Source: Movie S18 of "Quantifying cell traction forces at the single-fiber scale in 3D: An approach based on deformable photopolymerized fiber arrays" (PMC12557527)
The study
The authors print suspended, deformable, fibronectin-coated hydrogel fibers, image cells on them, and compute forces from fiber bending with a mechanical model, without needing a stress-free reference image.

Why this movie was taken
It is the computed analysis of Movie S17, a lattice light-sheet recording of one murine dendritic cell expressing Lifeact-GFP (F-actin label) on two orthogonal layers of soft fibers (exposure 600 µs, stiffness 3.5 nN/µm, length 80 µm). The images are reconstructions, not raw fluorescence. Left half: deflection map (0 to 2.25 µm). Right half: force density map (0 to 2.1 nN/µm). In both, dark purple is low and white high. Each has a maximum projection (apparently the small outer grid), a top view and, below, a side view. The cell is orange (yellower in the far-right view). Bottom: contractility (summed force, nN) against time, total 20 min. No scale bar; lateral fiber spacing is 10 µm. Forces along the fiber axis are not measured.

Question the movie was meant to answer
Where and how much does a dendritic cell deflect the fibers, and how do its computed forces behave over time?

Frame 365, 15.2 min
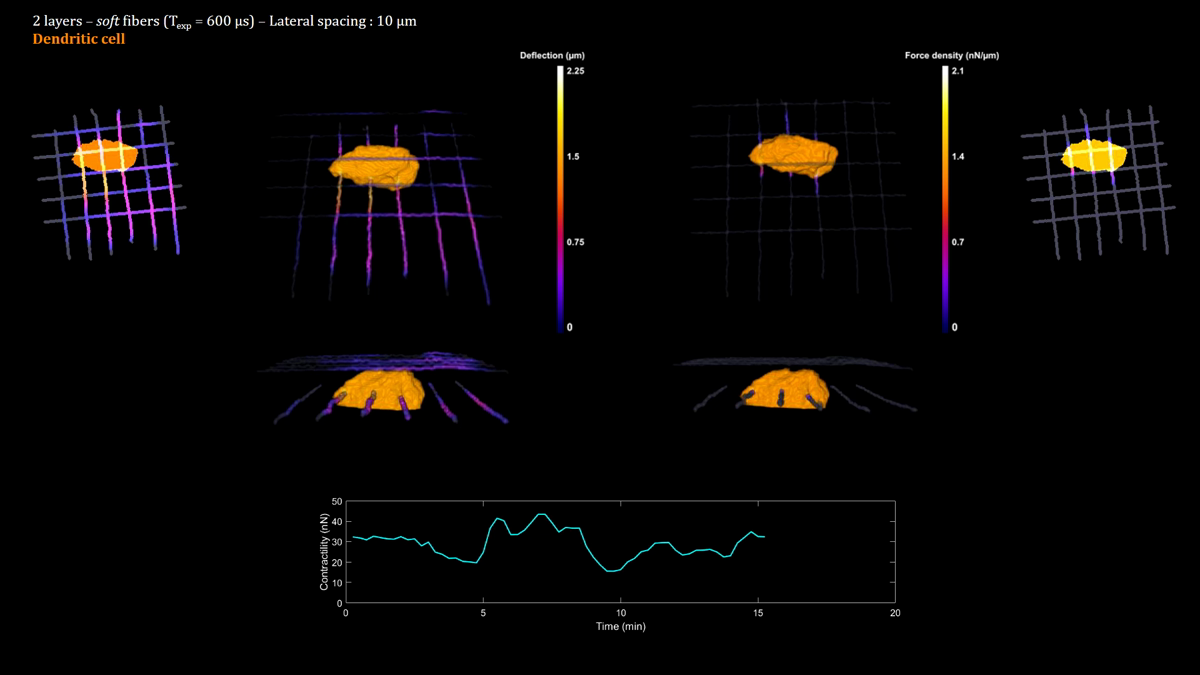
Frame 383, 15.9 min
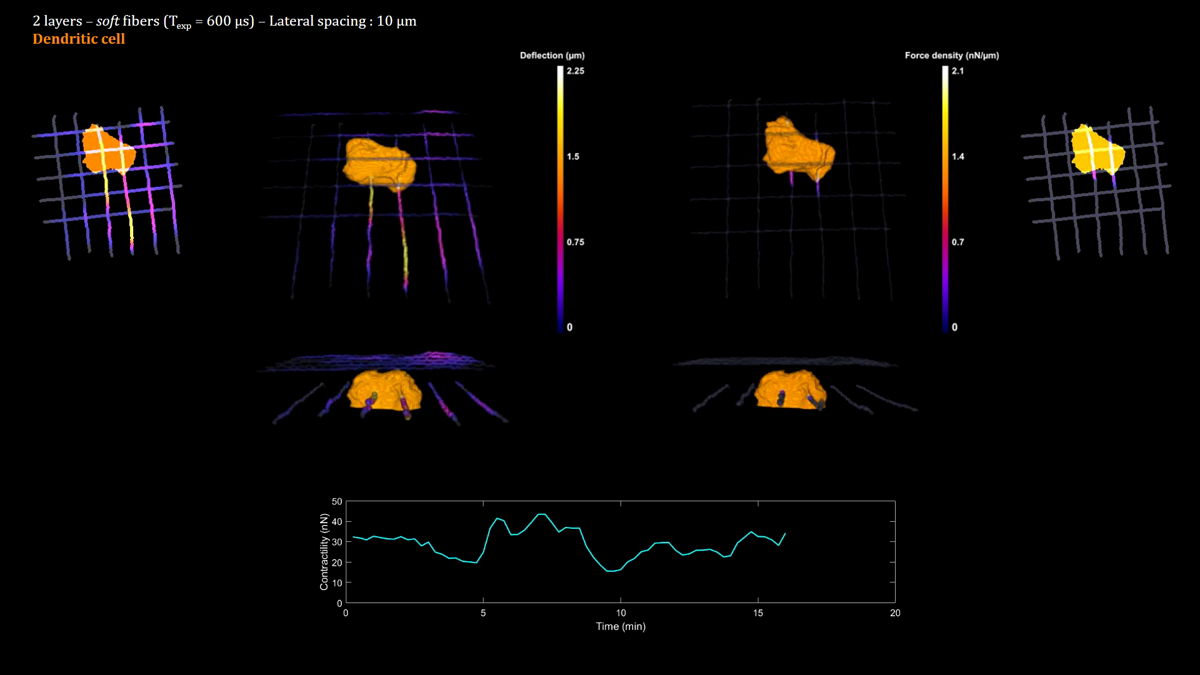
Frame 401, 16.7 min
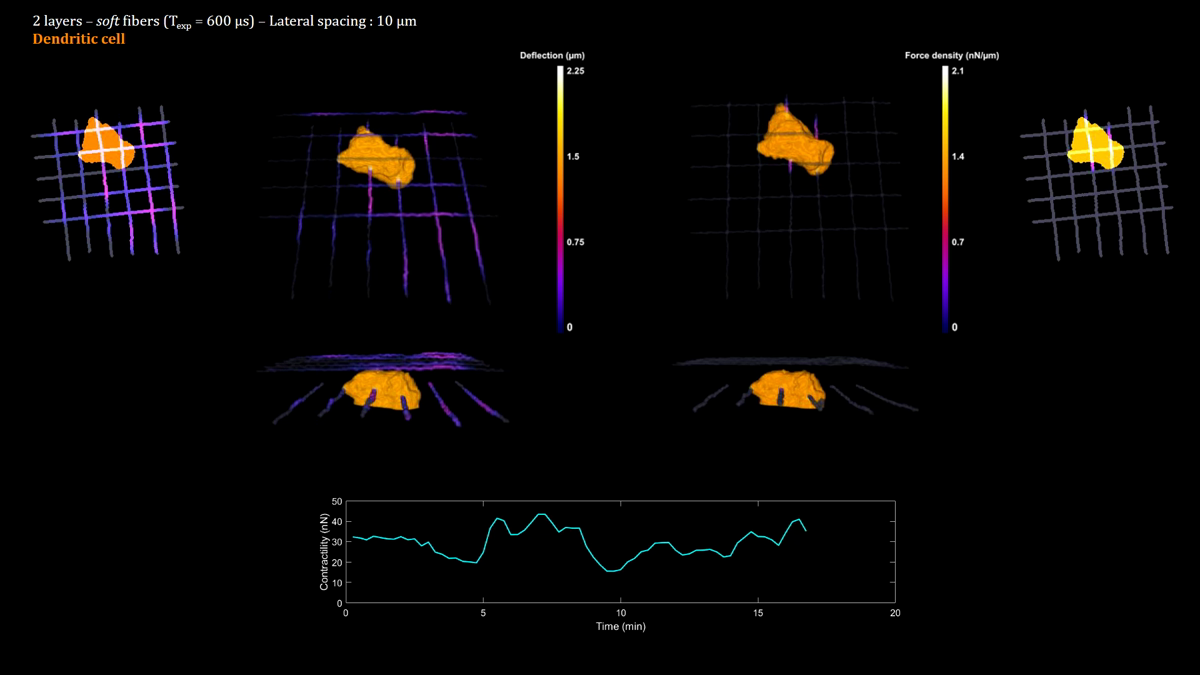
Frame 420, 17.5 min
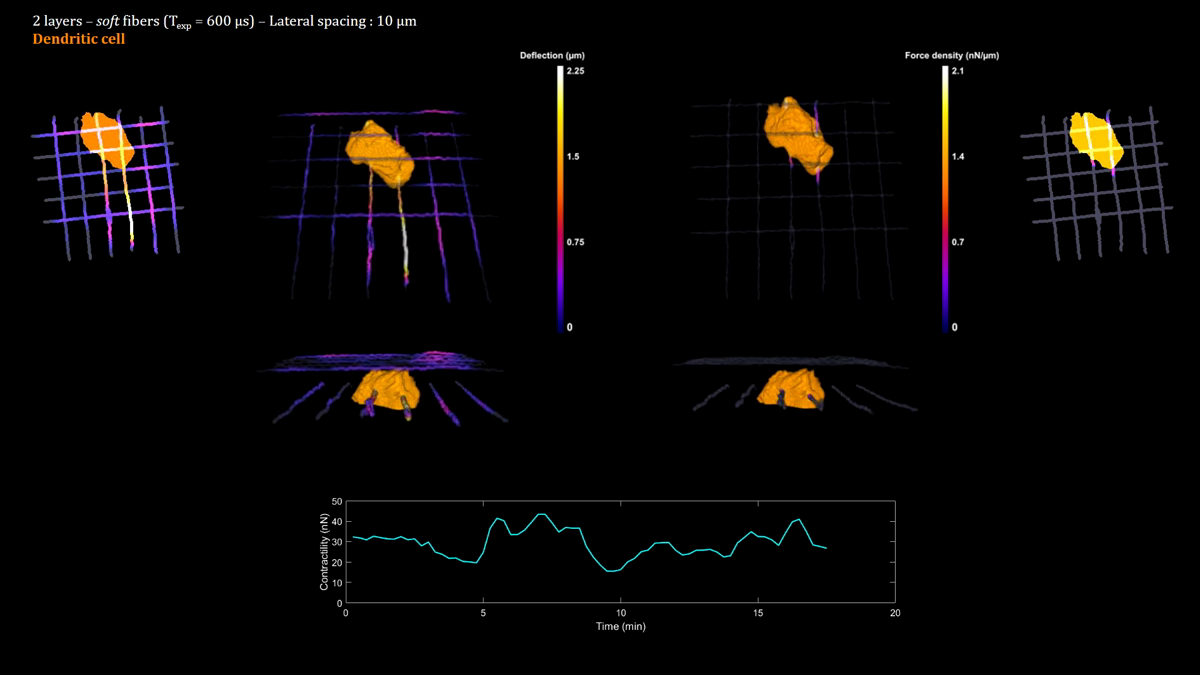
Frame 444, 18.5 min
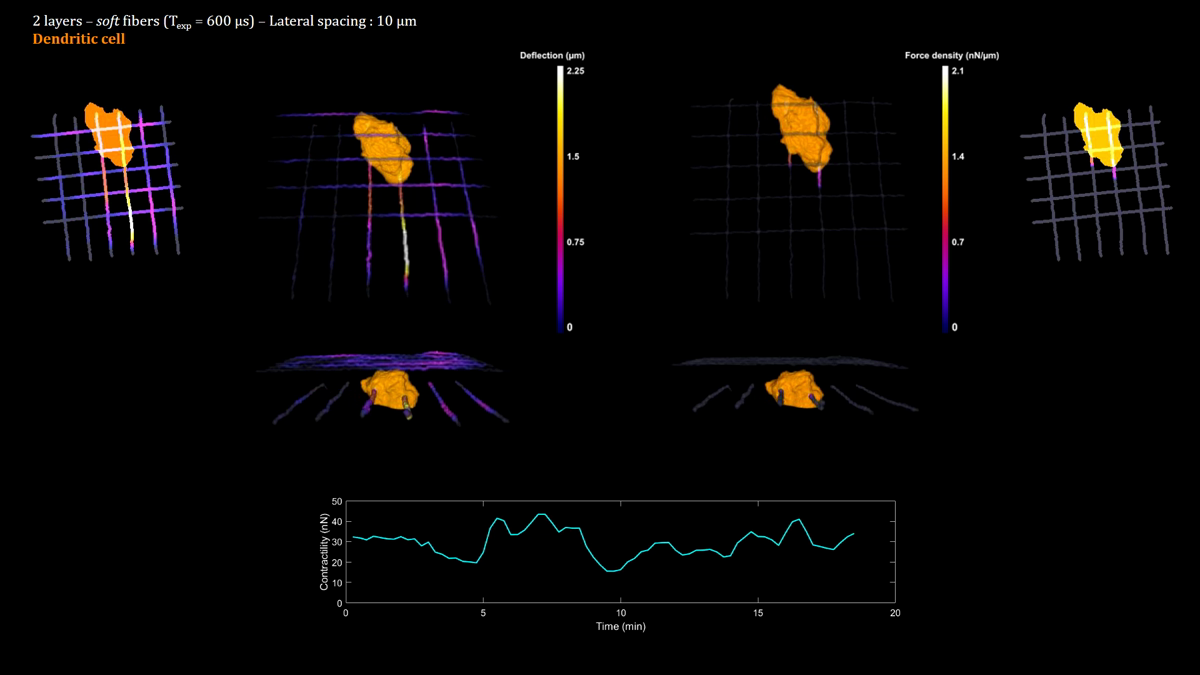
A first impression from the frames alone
The front is pinned at one upper fiber for about 15 min, then advances within minutes of letting go. Frames: from 0 to about 15 min the cell edge opposite the rounded end stays close to the same upper fiber, apart from short excursions near 9.1–10 and 11.4 min. Force density on that fiber is gone by 14.7 min and the beak by 15.2 min. By 15.9 min a lobe has passed the fiber, and by 18.5–20 min the cell lies beneath and beyond the outermost upper fiber, well over one 10 µm spacing further. The rounded end draws back more gradually over most of the movie. Inference: the crossing-layer contact may act as a brake or parking anchor that gates migration along the other layer. The notes record the release and the advance separately, not as a gate.

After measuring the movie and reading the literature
Cell moves on after losing its upper fiber
One immune cell kept its edge at an overhead fiber for about 15 minutes and moved on about a minute after the last computed pull there vanished, but it moved on from a different spot and most earlier drops in pull were not followed by a clear advance, so one cell cannot show that the grip was a brake.

The causal test cannot be run: there is one dendritic cell, with one lasting advance, and no cut fiber or one-layer control. What follows describes that cell.

The first reader saw its edge stay at one upper fiber for some 15 minutes and advance soon after letting go, and proposed a brake. The description holds. In the raw recording the edge stays within 2 um of the fiber until 15.5 min, apart from excursions of up to 2.7 um at 9.5-11.75 min, then goes more than 13 um beyond. Timing holds at three thresholds.

Letting go is staged. The fiber's in-plane bend halves at 9.25-9.75 min, is 85-90% gone by 12.5 min and vanishes at 15.25 min. But the computed force, which includes the vertical part, still marks the contact through 14.25 min and is absent at 14.5. That supports the first reader's order: force gone, then advance 1.25 min later, 1 of 1.

Other measurements speak against a simple brake. Of seven drops in bend, three are followed by an edge maximum above 2 um, making two separate advances; one drop goes with a retreat. Unloading rate and edge velocity are uncorrelated (r at most 0.04, p = 0.80). The edge can lie beyond a fiber that is still bent. The released part pulls back about 3 um while the crossing lobe lies 14-15 um to the left, on a side spreading since about 10.5 min. The cell top sinks below the upper layer, and the next upper fiber shows no bend beyond noise as the cell passes.

I favour reorientation, at about 0.5: the cell leaves the upper layer and commits to a second front beneath it. A rear-driven step is a rival; both advances accompany a rear step (r = 0.48, uncorrected p = 0.02), but the rear does not reliably precede unloading (p = 0.27). The brake keeps about 0.2, because the left lobe did not cross until the contact was lost and axial force is unmeasured.

Dendritic cells extend several protrusions and retract all but one (PMC7265309); competing fronts in neutrophil-like cells resolve late (PMC10150694). The source paper reports transient anchoring and shows this interval in Fig. 4F, without plotting edge position or single-fiber force over time in what I read. A fibroblast in S6 extends while crossing fibers stay bent, by eye. Cutting the upper fiber at 12-14 min in many dendritic cells would decide.

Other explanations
1) Crossing fiber as brake/gate, about 0.2 (raised from 0.12). For: lasting advance only after total loss of force and bend, 1 of 1; partial release at 9.25-9.75 coincides with the first excursion. Against: 4 of 7 drops without an advance above 2 um; edge up to 2.7 um beyond a still-bent fiber at 9.5-11.75; advance 14-15 um to the side; r about 0.
2) Rear-driven step, about 0.2. For: 2 of 2 front advances accompany a rear step; rear-to-front r 0.48 within 0-3 min, circular-shift p = 0.02 (one of three tests, uncorrected; this corrects my first statement that it was not significant). Against: rear-to-unloading p = 0.27; a 0.22 um unloading at 6.5-7.5 min comes before or with the first rear step (7.0-7.25 start), so rear-first order is not established; the third rear step, in the advance, vanishes at the strictest threshold.
3) Artefact, about 0.03: F-actin signal falls to about a third, but timing holds at three thresholds and the bend is from the fiber channel.
4) The gripped beak was the uropod and polarity reversed: cannot be told from Lifeact; the authors mention uropod anchoring without naming the end.

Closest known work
Nearest: PMC7265309 (passages opened): dendritic cells in pillar mazes and branched channels extend several protrusions, retract all but one and advance; failed retraction or adhesion resolution entangles them. Left as new here: edge and rear timing beside the bend of one fiber, in one unconfined cell.
PMC12557527 (source, opened): same cell, transient anchoring; no release-advance timing.
PMC10150694 (passages opened): neutrophil-like cells resolve competing fronts late through stretching; no fiber force.
PMC4491822 (passages opened): immature dendritic cells alternate slow and fast phases through front myosin IIA, with no fiber brake.
PMC5863766 (passages opened): Dictyostelium can start by rear retraction with delayed front protrusion.
PMC5809563 (passages opened): glioma cells slower and less persistent on orthogonal networks than on single or parallel fibers; nearest support for crossing fibers hindering motion.

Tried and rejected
Single late release: the in-plane bend decays in stages. Claim that F2 was already nearly unloaded from 12.5 min: withdrawn, since computed force is visible to 14.25. Claim that the rear always moves before unloading: withdrawn. Bleaching/threshold artefact: rejected. Colour-pixel counts and colour decoding on S18: too noisy or contaminated by crossing fibers for values. First side-view crop cut off the cell top, repeated. Second dendritic cell or one-layer dendritic control: none listed. Searches found no paper timing single-fiber release against advance.

